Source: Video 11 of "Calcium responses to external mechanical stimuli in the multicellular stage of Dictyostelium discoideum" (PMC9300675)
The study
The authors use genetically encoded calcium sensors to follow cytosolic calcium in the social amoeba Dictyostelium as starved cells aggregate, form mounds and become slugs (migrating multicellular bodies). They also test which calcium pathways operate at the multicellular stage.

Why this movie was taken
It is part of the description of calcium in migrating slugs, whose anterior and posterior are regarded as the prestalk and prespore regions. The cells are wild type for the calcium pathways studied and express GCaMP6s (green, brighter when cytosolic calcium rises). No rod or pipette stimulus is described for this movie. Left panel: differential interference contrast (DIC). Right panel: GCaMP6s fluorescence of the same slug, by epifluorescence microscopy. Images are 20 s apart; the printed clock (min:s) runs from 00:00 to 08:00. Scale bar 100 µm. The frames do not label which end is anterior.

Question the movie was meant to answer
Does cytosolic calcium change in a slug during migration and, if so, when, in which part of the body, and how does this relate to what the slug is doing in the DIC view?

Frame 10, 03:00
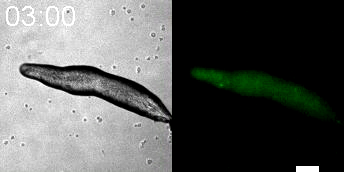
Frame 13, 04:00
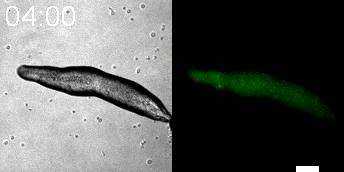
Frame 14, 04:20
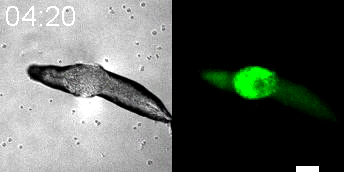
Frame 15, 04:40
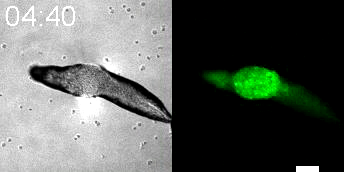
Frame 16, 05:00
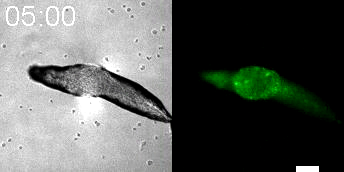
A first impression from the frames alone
A regional calcium burst appears in the same 20 s interval as a contact-like patch in DIC, with no pipette present. Seen: at 04:00 the body is uniformly low. At 04:20 one rounded region has risen about fourfold or more and is partly saturated. The same region loses its dark refractive edges, shows cell texture, widens slightly and gains bright meniscus-like zones on both flanks. Known: pressure on single Dictyostelium cells raises cytosolic calcium (PMC7007555). Inference: a migrating slug whose raised mid-body lands on its substrate may stimulate itself mechanically, so the burst would report touchdown rather than locomotion. The order of calcium, contraction and contact is unresolved at 20 s. The uneven rise and the later fall without loss of the patch argue against a purely optical cause.

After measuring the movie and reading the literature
Slug calcium flashes where its body touches down
When part of a crawling slime-mould slug suddenly sticks down onto the agar, calcium jumps in that part of the body within the same 20 seconds and then fades although the contact remains; the source paper already reports this.

What cannot be tested comes first. Frames are 20 s apart and there is no reference dye, so the order of contact, contraction and calcium, and the role of force as against wetting, stay open.

The observation itself is sound. The slug's calcium signal is steady for four minutes. Between 04:00 and 04:20 a rounded region behind the tip rises from 44 to at least 207 display units (partly saturated) while the posterior hardly changes. In the same interval that region loses its dark DIC edges and gains bright flanks, and the outlines coincide after approximate alignment. Short strips ahead of and behind the patch rise less, the posterior one a frame late. The signal returns to 46 while the contact patch persists, so optics cannot account for the burst.

Contact-linked bursts recur. In Movie 10 the tip alone changes and flashes, and the signal spreads past the contact zone. In Movie 3, 9 of 9 bursts coincide with the largest DIC change of their local sequence, although the margin is small for two neighbouring slugs. A search that began from DIC found seven recognisable touchdowns besides the main one, all with a 1.6-2.5-fold rise, among 47 flags that were mostly slug movement. One messy collapse (idx 148-150) showed no rise at the flagged frame. These figures do not give a rate of silent touchdowns. Nor are they independent experiments: the slugs of Movies 10 and 11 match Movie 3 by template (r about 0.96), so the claim rests on about eight slugs, probably in one dish.

That touch causes the burst is an inference, and a good one. A micropipette alone gave a burst in 2 of 2 movies after flat baselines. In the paper, rod pressure gave bursts in 9 of 9 wild-type tests, and an iplA- slug shows contact well before a weak calcium rise. Against it, the tip retracts about 45-50 µm in the same 20 s, so calcium-driven contraction before contact is possible, and three slugs fired in one kept frame, perhaps after a disturbance. Supplementary Fig. 3 shows bursts with no contact view.

The finding is not new. Fig. 2e shows this slug with an arrow at agar contact, and Fig. 2f marks the contact time; the text draws the same conclusion and tests it with iplA-, pzoA- and EGTA. The Piezo lead from single cells (PMC7007555) does not carry over, since pzoA- slugs respond like wild type.

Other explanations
1) Purely optical effect of contact, about 3%: signal returns to 46 (baseline 44) with contact intact, the rise is uneven, a non-contact strip rises later, and in Movie 10 the contacting tip ends dimmer (94 to 47). For: contact does change brightness, so fold values are not pure calcium. 2) Calcium first, then contraction or collapse and contact, about 10%: the tip retracts about 45-50 µm in the same 20 s, and the DIC step in 9 of 9 bursts would also follow from contraction. Against: rod and pipette suffice; iplA- contact precedes calcium. 3) Wetting, capillary pull or osmotic exposure as paraffin is displaced from water agar, about 6%: meniscus-like zones appear; Methods and Supp. Fig. 4 confirm paraffin. Not excluded, but not needed given pipette bursts. 4) A dish disturbance triggering touchdown: three slugs burst in the same kept frame (idx 251); would explain timing, not remove the link. 5) Spontaneous calcium without contact, about 1% for this event: Supp. Fig. 3 shows irregular bursts with no DIC shown, so contact is not proven for every slug burst.

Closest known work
PMC9300675 (source, opened): the same event and interpretation, with mutant and EGTA tests; nothing biological is left as new. PMC11274586 (review, opened): restates the slug mechanical calcium response. PMC7007555 (opened): load raises cytosolic calcium in single cells via Piezo; differs in stage and channel, as pzoA- slugs respond like wild type in the source. PMC3919814 (opened): PKD2 in shear-flow sensing of single cells; no slug contact.

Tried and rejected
Optical-only and drift/splice explanations tested and rejected. Dark-threshold DIC segmentation failed after contact because the rims vanish; tip remeasured in a fixed row band. The first Movie 3 detector also picked up moving slugs (idx 187, 174, 131). Calling idx 202 'no clear contact' by eye was replaced by measurement: its DIC step is 0.120 against 0.029-0.052. The DIC-first detector has many movement false positives (40 of 47 flags showed no rise of 1.6-fold or more), so it gives no reliable touchdown denominator; 7 further flags at idx 132-250 etc. were judged by eye only. Treating Movies 3, 10 and 11 as independent repeats was dropped.

